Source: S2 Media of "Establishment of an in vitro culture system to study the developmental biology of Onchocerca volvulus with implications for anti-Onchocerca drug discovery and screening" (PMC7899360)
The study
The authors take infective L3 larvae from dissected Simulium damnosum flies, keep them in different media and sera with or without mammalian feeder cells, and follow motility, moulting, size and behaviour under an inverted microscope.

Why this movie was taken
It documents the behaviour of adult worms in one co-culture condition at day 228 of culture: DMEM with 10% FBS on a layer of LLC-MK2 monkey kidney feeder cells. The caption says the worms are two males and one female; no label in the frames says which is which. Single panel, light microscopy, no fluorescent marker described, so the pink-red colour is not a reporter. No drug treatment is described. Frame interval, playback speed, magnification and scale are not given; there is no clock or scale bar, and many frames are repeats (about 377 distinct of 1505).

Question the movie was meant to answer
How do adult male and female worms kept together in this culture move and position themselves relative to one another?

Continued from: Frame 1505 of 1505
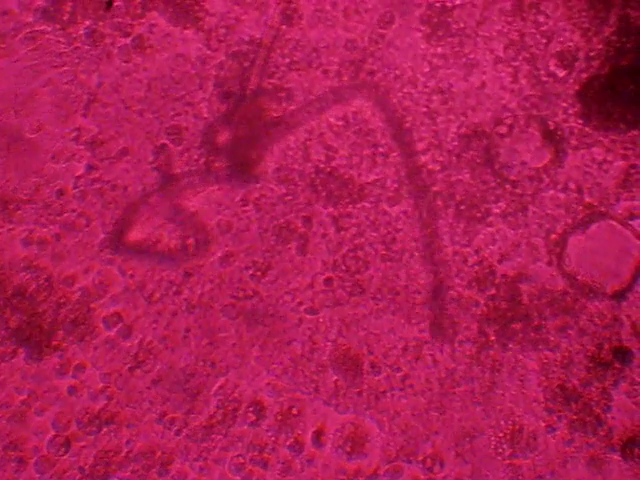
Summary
Adult *Onchocerca volvulus* bend by contracting longitudinal muscle against a pressurised body cavity and flexible cuticle. Movement relative to the feeder cells separates this activity from dish motion; real time is unknown, so times are frame numbers. The worms begin crossed at a knot (frame 1) and draw in a loop (frames 17–21). One folded limb then swings across, and the knot travels, still joined, almost out of view (by 201). The worms are next found clustered (by 393), repeatedly opening and refolding, and they shift the cluster again (by 581). One long limb swings, folds and reopens (621–729), then limbs unfold on both sides of the crossing (by 857). The crossing shifts toward a cell clump, is pulled toward the connecting stretch's side and slips partly back (857–905), and a limb doubles into a hairpin (by 977). The view then follows a free limb with a probable true end, which flexes and extends repeatedly (by 1129 to 1269). The crossing is found again by 1457, and at 1505 a limb has swung into a wide arch while the junction persists.

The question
The movie answers this partly. The worms stay vigorously motile, and wherever the crossing is visible their bodies gather at it, while limbs extend, fold and sweep around it (frames 1, 393, 857, 981 and 1505). The crossing also travels over nearly still cells (about 157–199, 550–568 and 862–871), so the group can move while linked. No separation is seen, but the junction is briefly at the edge or out of view near 201 and is out of view for a long stretch from about 1066 to 1366. The movie does not show what each sex does: I cannot trace three whole bodies, tell males from the female, or distinguish copulation from attraction or tangling. The long stretch is clearly wider far from the crossing (about 28–30 pixels) than close to it or than two limbs at the knot (about 16–19). A wider female body is one possible reading, but a taper within one worm, or two different worms, would look the same.

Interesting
1. The junction survives pulls and limb crossings (861–1505). It could be a male coiled around the female, or a tangle. The study's S1 movie, captioned as male–female attachment at day 214 in the same culture system, also shows bodies staying together while they bend. I am confident the junction here persists when visible, but not of its cause. Test: image the knot at higher magnification for spicules and vulva, and compare same-sex with mixed groups.

2. Bending is regional: the central limb stays nearly straight while neighbouring limbs arch or fold (857–977). This could reflect local neuromuscular control, differences between worms, or mechanical restraint by the knot. I am fairly sure of the pattern, unsure of the cause. Test: track curvature along isolated and paired worms.

3. The feeder layer has rounded cells, dark clumps and, by 1505, rimmed clear gaps in view. The gaps come into view as the dish moves, so their formation is not seen, and similar rimmed gaps appear in the study's S1 and S3 movies. They could reflect ageing, detachment or abrasion, or be fluid-filled domes, as kidney epithelia can form. In S3 (day 205) dark particulate matter clings to the worms; here several clumps keep their places while limbs pass over them, although one appears where a limb has just swung (about 151). My confidence is low. Test: viability staining and focal sections, with age-matched worm-free layers.

